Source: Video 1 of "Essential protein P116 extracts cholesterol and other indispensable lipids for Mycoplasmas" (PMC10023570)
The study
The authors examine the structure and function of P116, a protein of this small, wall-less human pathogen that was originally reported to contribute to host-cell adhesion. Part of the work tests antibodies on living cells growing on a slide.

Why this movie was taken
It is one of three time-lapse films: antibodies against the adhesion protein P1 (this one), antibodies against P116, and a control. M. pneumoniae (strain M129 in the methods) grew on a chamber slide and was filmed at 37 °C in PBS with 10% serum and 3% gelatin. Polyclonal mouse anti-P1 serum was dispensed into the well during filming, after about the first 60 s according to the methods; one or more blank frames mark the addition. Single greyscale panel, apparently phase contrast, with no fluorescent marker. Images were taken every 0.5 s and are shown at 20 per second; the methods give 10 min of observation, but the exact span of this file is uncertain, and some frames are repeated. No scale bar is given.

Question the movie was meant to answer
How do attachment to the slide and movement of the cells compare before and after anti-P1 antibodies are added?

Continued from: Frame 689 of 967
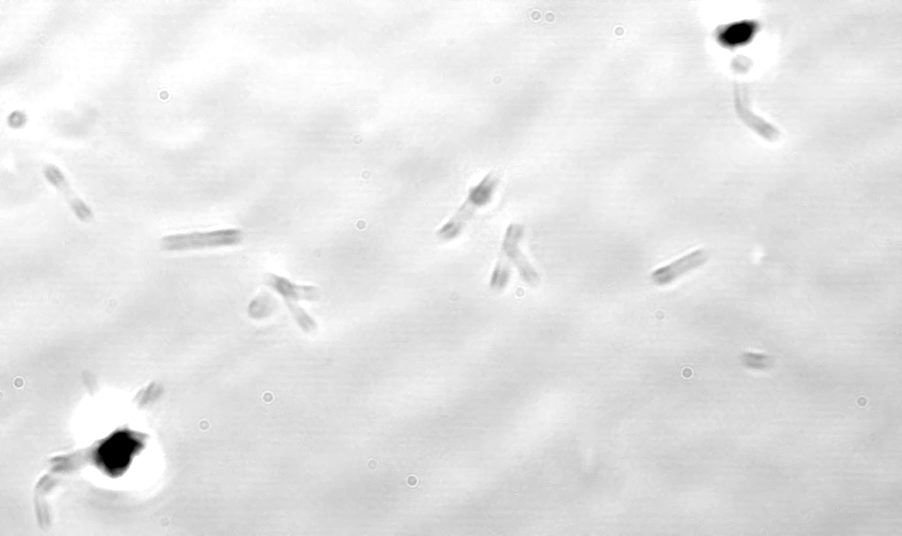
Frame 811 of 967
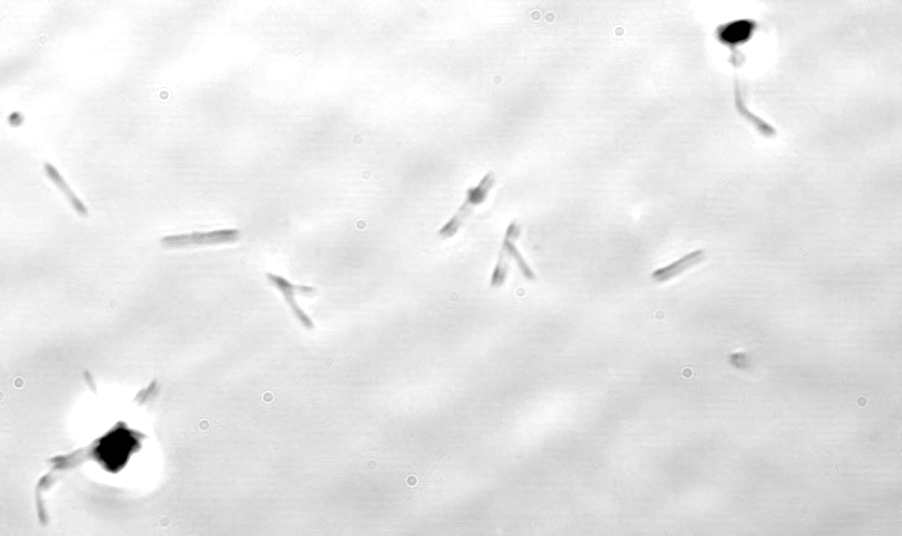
Gliding has now stopped among the small cells, and the slide loses another of them, nominally 5.3 min after the probable serum addition. The cell near the fork beside the broken chain lies flat again and slips less than a body length in about 30 s. It then tips onto one end, blurs within about 2 s and drifts as a faint ring past the fork's prong, while the fork itself is in good focus, so it has detached rather than glided off. Lying flat therefore did not mean a durable hold.

The short rod that landed below the long rod has settled only loosely: it stays within about a body length but keeps turning, foreshortening and standing up as its neighbours come into focus. This fits a tethered cell rocked by thermal motion, with too few free P1 adhesins to complete binding cycles in sequence. No new glider is seen entering, unlike before serum.

The forks, long rods and aggregate filaments hold. They were already stationary, so they test grip rather than gliding. In other work, a monoclonal antibody to P1 likewise released gliding cells but left non-moving ones attached, because its site on P1 is exposed only while the adhesin cycles (PMC11984735). A similar rule may protect the groups here, although shielding against the slide or other contacts could also hold them.

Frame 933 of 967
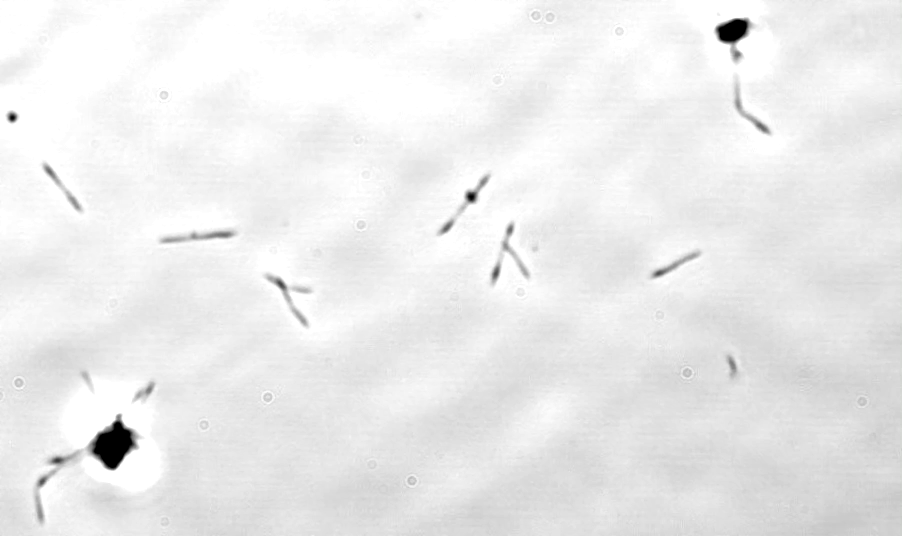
Gliding remains stopped over this further minute (nominal), but attachment is not abolished, so the antibody's apparent effect on the small cells has reached a near-steady state about 6.3 min after the probable serum addition. The last small cell, below the long rod, neither leaves nor travels. While the field is out of focus its neighbours stay elongated but it looks round, so it is probably standing on one pole for about 25 s. Once the field is sharp it lies down and rocks to and fro through a wide angle, sometimes bent, with one end always on the same spot. That fits a flexible cell rocking thermally on one or a few residual bonds at that pole. If it is still trying to pull, too few free P1 adhesins probably remain to carry it forward.

The sharp focus also shows that the missing gliders have truly left the slide here, and none arrives to replace them. The forks, rods and aggregate filaments keep their positions and shapes through the defocus and recovery, so their grip still outlasts the antibody. Blaming P1 blocking specifically depends on the control film.

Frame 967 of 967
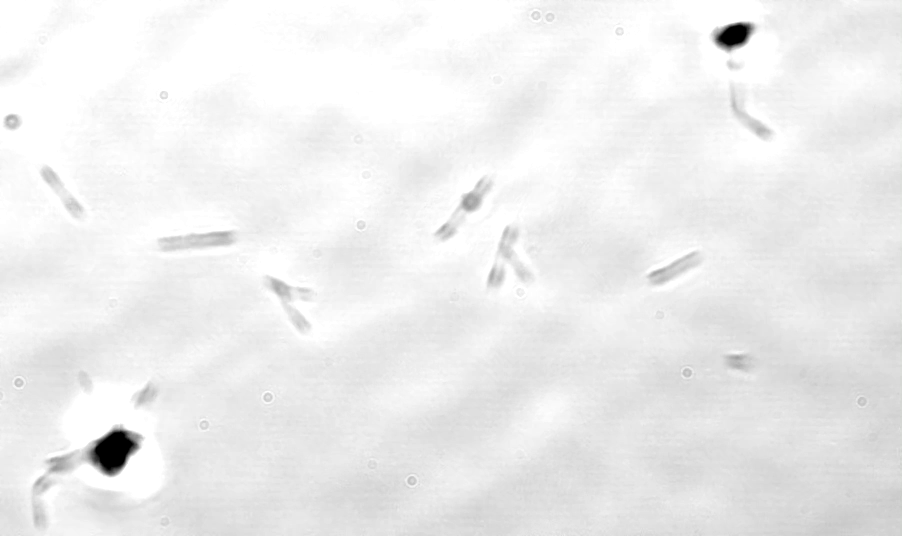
The film ends with gliding still stopped but grip not fully lost, nominally 6.7 min after the probable serum addition. Over these last 17 s the remaining small cell rocks back and forth about the same fixed end, reversing direction several times, and makes its widest swings only in the last few seconds; it goes nowhere. A turn that keeps reversing fits thermal motion on a residual tether better than steady pulling, though a few unblocked P1 adhesins could still tug weakly. The forks, rods and aggregate filaments hold their places; their doubled outlines are defocus.

Overall, the single cells travelled freely before serum. They began to lift off about 2.4 min after it, and by about 4 min the last travel was over, leaving cells that were tethered or gone, as expected if antibody progressively removes P1 from the binding cycle. In other work, antisera to the whole P1 ectodomain stopped half the gliding cells after about 4 min (PMC11984735), a similar delay. In the study's control film, and in the one with anti-P116, small cells are still gliding at the end, so time on the slide, or antibody binding to just any surface protein, is not a sufficient explanation. The anchored groups' persistence shows that release is incomplete here.

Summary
*M. pneumoniae* cells grip and glide through the P1–P40/P90 adhesin complex, concentrated at the attachment organelle; in other work it binds sialylated glycans, presumably in repeated cycles of binding and release. Before serum (frames 3–153, nominally the first 77 s), small cells glided along independent, often curving paths, at up to about a body length every 3 s, while longer rods, forks and aggregates stayed anchored. Serum probably arrived during the blank frames just before frame 163 (about 80 s). Gliding then continued at much the same pace for over two minutes; a chain broke and one of its segments shed a gliding rod by frame 367. From about frame 447 (3.7 min into the film) small cells began to lift off one after another, blurring into drifting rings within about 2 s, and others slowed or stalled. By frame 597 (5 min) the two left were swinging about one fixed end. One of them glided once more, at reduced pace, until about frame 640, then detached (about frame 663); the other detached near frame 760. One cell that had landed from above rocked on its spot to the end. The anchored groups never left, consistent with incomplete release.

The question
Before serum, most cells were attached and the small ones glided freely, with two probable detachments. After serum, both attachment and gliding persisted at first, then declined: about six small cells were in view at frame 367, two poorly held ones at frame 597 and one non-travelling cell at frame 967. At least six small cells were seen lifting off between frames 447 and 765. Gliding stopped in this field about 4 min after serum, whereas attachment failed only among small cells. The study's control film and its anti-P116 film both still show gliding cells at their ends, which supports an effect of the anti-P1 serum rather than of time or of any bound antibody. The delay resembles other work, where antisera to the P1 ectodomain stopped half the gliding cells after about 4 min (PMC11984735). Limits remain: few cells were followed, some left at the edges, the fields differ in density, and the anchored groups were already stationary.

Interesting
First, the longer rods and forks kept their grip when small cells lost theirs. In other work, an anti-P1 monoclonal released moving cells but not stationary ones, because its site is exposed only while the adhesin cycles (PMC11984735). That could apply here, but shared load among several organelles, or P1 shielded against the slide, could too. The difference is clear; the cause is a guess. Fluorescent anti-P1 Fab fragments and a tagged organelle protein could relate antibody occupancy and organelle number to release.

Second, the long chain parted (frames 163–269), and one segment later released a gliding rod (by frame 367). Gliding traction may help daughters separate. I am confident of the partings, but not that they completed division; the cells may only have been touching. Membrane and organelle labels could decide, comparing gliding-deficient mutants.

Third, failing cells pivoted about one fixed end (frames 559–675 for one, 577–611 for another, and 877–967 for the cell that had landed), unlike the three-pronged cell that circled before serum, in which no point stayed still. The attachment organelle may be the last contact, with antibody stopping travel before abolishing grip. Confidence is high for the tether, low for which pole. Labelled organelles imaged by TIRF, with antibody titration, could test this.

